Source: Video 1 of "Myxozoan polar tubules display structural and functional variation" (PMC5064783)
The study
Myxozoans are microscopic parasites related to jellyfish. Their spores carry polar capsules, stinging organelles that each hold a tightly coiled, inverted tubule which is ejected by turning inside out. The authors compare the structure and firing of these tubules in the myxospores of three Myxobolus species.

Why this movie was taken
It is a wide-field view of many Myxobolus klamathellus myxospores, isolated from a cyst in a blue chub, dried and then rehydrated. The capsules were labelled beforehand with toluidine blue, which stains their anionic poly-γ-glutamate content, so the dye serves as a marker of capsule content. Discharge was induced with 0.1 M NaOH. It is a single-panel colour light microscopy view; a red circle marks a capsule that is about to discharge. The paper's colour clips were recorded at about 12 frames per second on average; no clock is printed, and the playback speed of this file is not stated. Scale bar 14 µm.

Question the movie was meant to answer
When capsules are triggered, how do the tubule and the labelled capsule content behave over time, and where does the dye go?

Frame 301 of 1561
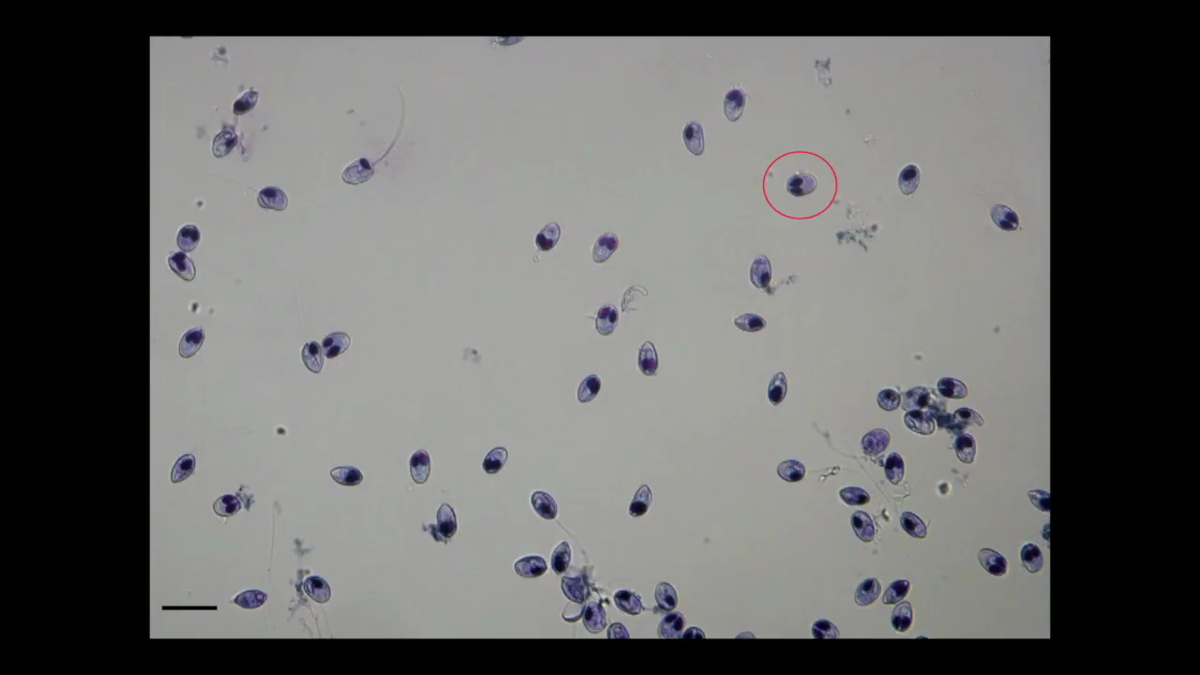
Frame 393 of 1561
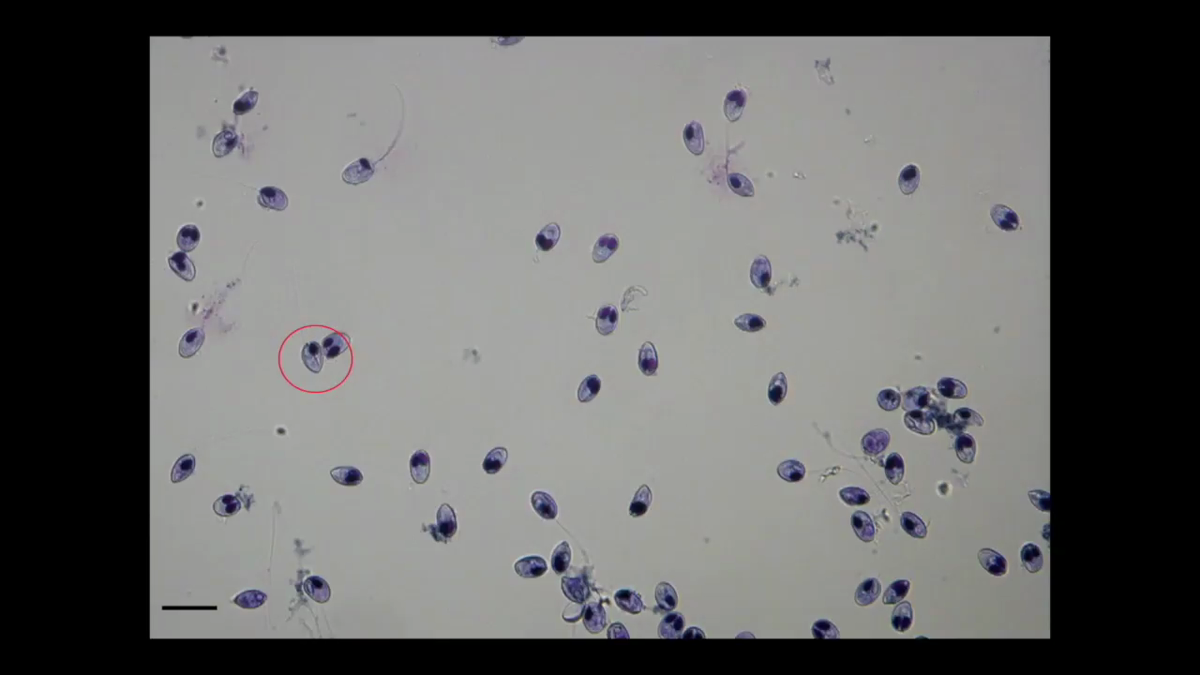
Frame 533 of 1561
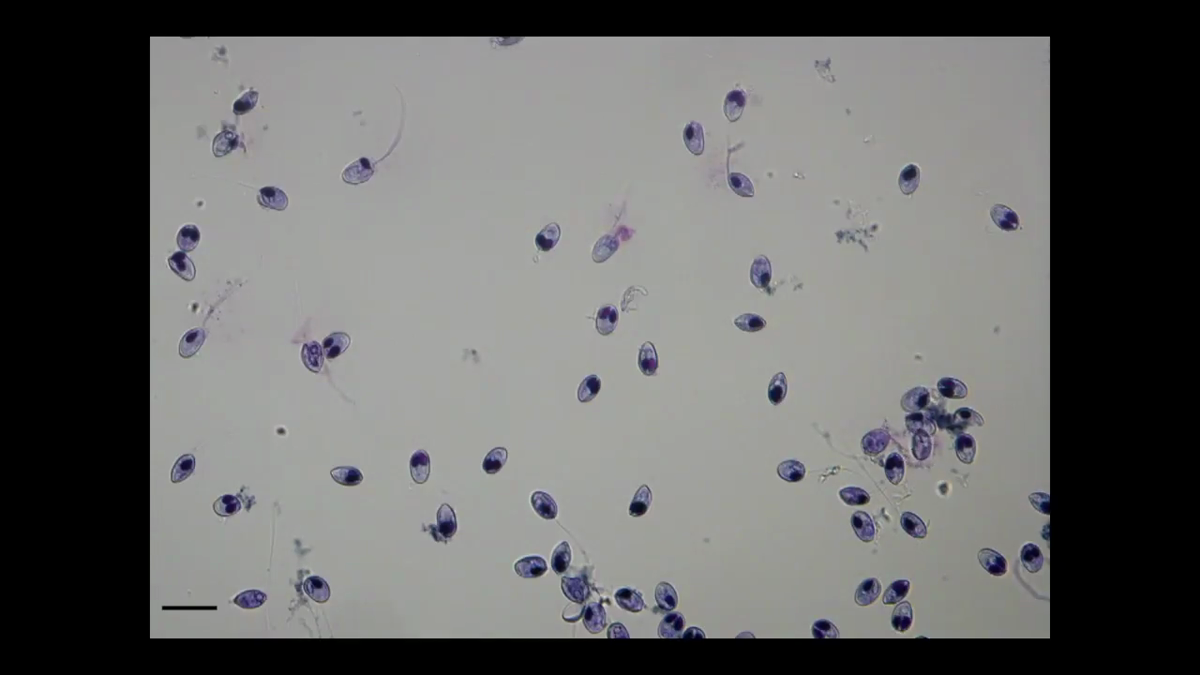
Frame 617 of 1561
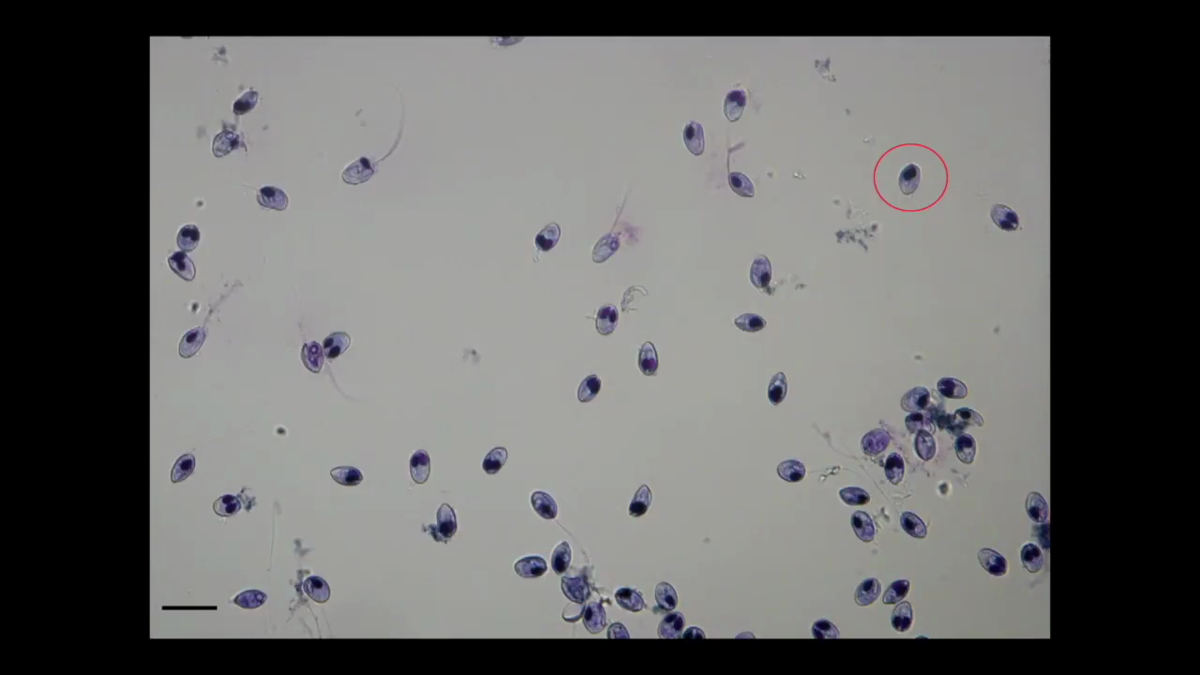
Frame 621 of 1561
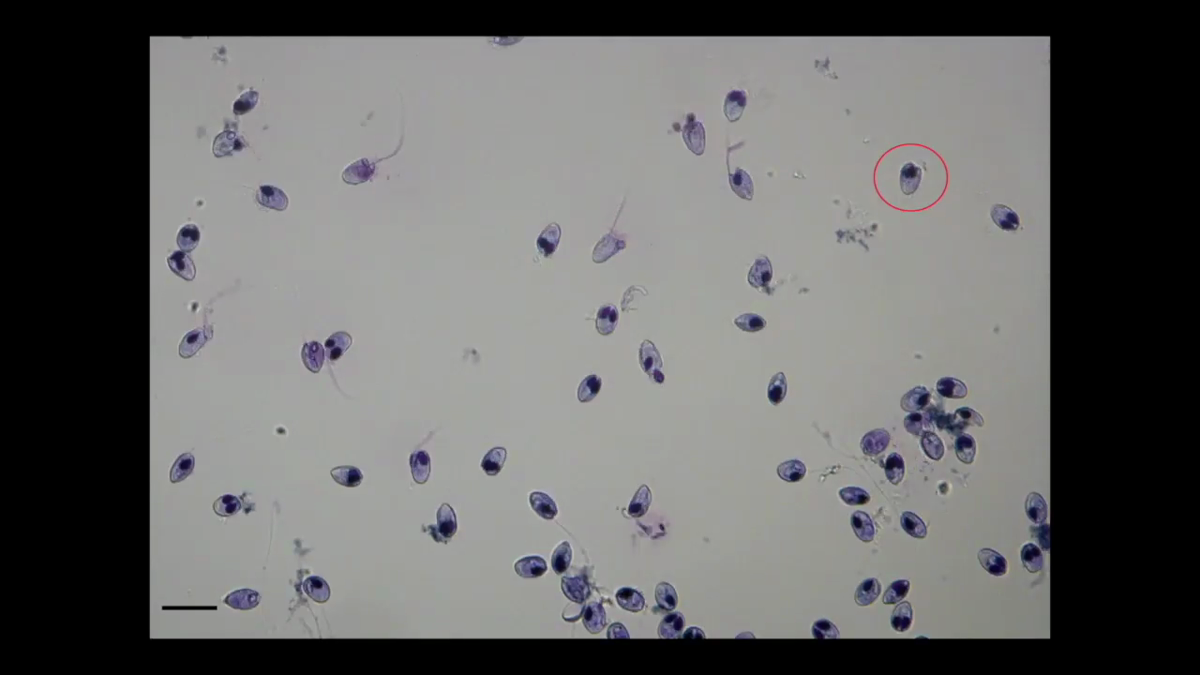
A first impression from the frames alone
A contracting tubule drags its own spore toward an attachment point. Seen: the spore stays put while its tubule extends past one neighbour to another. It then slides about 16 µm toward the tubule and rolls as the tubule shortens and dye escapes, while the far loop initially holds its place. Spores whose tubules contract near 670, 811 and 973 barely move. Inference: eversion, sticking and contraction can together act as a winch, and movement depends on distal anchorage. In an infection this could bring spore and host surface together, but the movie has no host.

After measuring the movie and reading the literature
A stuck stinging thread reels in its spore
In 1 of 11 measured firings, a fish parasite's stinging thread stayed fixed at its far end and its shortening coincided with the spore sliding about 16 µm, an effect the authors already report and show in a close-up video.

The first reader's observation holds, for one spore. Of 11 M. klamathellus discharges measured in the main movie, one shows a spore sliding far while its tubule contracts. Eight others shift by 0.5 µm or less.

The movie cannot test force, adhesion or a host, and the strict form of the idea, that movement depends on a held tip, did not survive. Spore 5 advances about 2 µm and rolls as its tubule shortens, though its tip retracts. In Video 4, a M. shantungensis spore recoils about 7 µm, then is drawn about 14 µm along its tubule while the apparent tip moves in about 29 µm. Spore 28 moves about 4.3 µm during extension and hardly at all during contraction.

In the event itself, a tubule loops past one neighbour and ends beside another. Its spore stays still while the tubule is extended. As the tubule tightens and leaks dye, the spore's rear edge advances 16 µm, mostly between frames 331 and 343, and the spore rolls. Over the same frames the far tip stays within 0.7 px, while the loop's bend shifts a few pixels and then collapses. After 343 the thread is forked and the tip cannot be followed. The two neighbours and several specks do not move during the slide, which excludes flow. The spore moves toward the side where dye escapes, which argues against a jet. Tension in a held, shortening tubule is the best reading, but tension and the nature of the hold are inferred.

The path was not straight at the tip. It lay 39° off that line and 11° off the line to the bend, so the spore gained only about 8.5 µm on the tip. The bend, by sticking or drag, may have carried much of the load, and this spore's own grip on the glass may have been weak.

None of this is a discovery. The paper states that if a tubule anchored after firing, contraction pulled the spore toward the anchor point, and cites Video 3. Video 3 is this same event, with the anchor marked, so it is not an independent repeat. The Background credits earlier work with the pulling idea, and a Ceratonova shasta paper restates it. Figures 1 and 2 do not plot spore displacement. What remains new is a distance, a direction and a count from a single event.

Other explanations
1. Bulk flow or stage drift (about 1%): against, neighbours and three specks stay put.
2. Jet or recoil as main cause (about 5%): for, recoil exists (spore 28, Video 4) and dye escapes during the move. Against, the spore moves toward the dye side, opposite to a forward jet's reaction, and not during eversion.
3. Roll only (about 1%): against, the rear edge itself moves 16 µm.
4. Mid-loop adhesion or drag, not the tip, carried the load (about 40%, can add to the main reading): for, the motion points at the bend, and Video 4 and spore 5 move without a held tip. Against as a full account, the tip did stay fixed to 343 and a faint thread still runs to that place.
5. Weak grip of this spore on the glass explains why it moved and others did not (about 60% as co-factor): not separable here.

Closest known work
Nearest: PMC5064783 (opened, read in full): same event and same claim. Left over: only the 16 µm measurement, the off-axis path and the 1-of-11 count.
PMC5566210 (opened at matching passage): fired tubule anchors the spore to the host, in some cases contracting to achieve closer contact; a general statement, no track.
PMC8684318 (search abstract only): myxozoan nematocysts used for adhesion to hosts.
PMC4321713 (search abstract only): elastic protein in Hydra capsule walls and tubules; not about pulling.

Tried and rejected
Tracking 40 spores by nearest blob gave false moves from circles, dye, tubules and merged blobs; not used. Rear-half templates gave a false 13 px jump for spore 9: its rear edge is unchanged and the zoom shows it still. For spore 5 the template gave about 17 px, but roll inflates this; the rear edge gives about 2 µm. Tip fixation was measured only for the main event; retraction in the others was judged by eye, and for spore 11 the tip's fate was not established. In Video 4 the apparent tip could be the end of the visible dye, with an unseen thread beyond it. The fork after frame 349 (fold, break or second strand) is unresolved. No firm speed is given because playback rate is unknown. The jump at frame 619 may be a cut and lies outside the event.

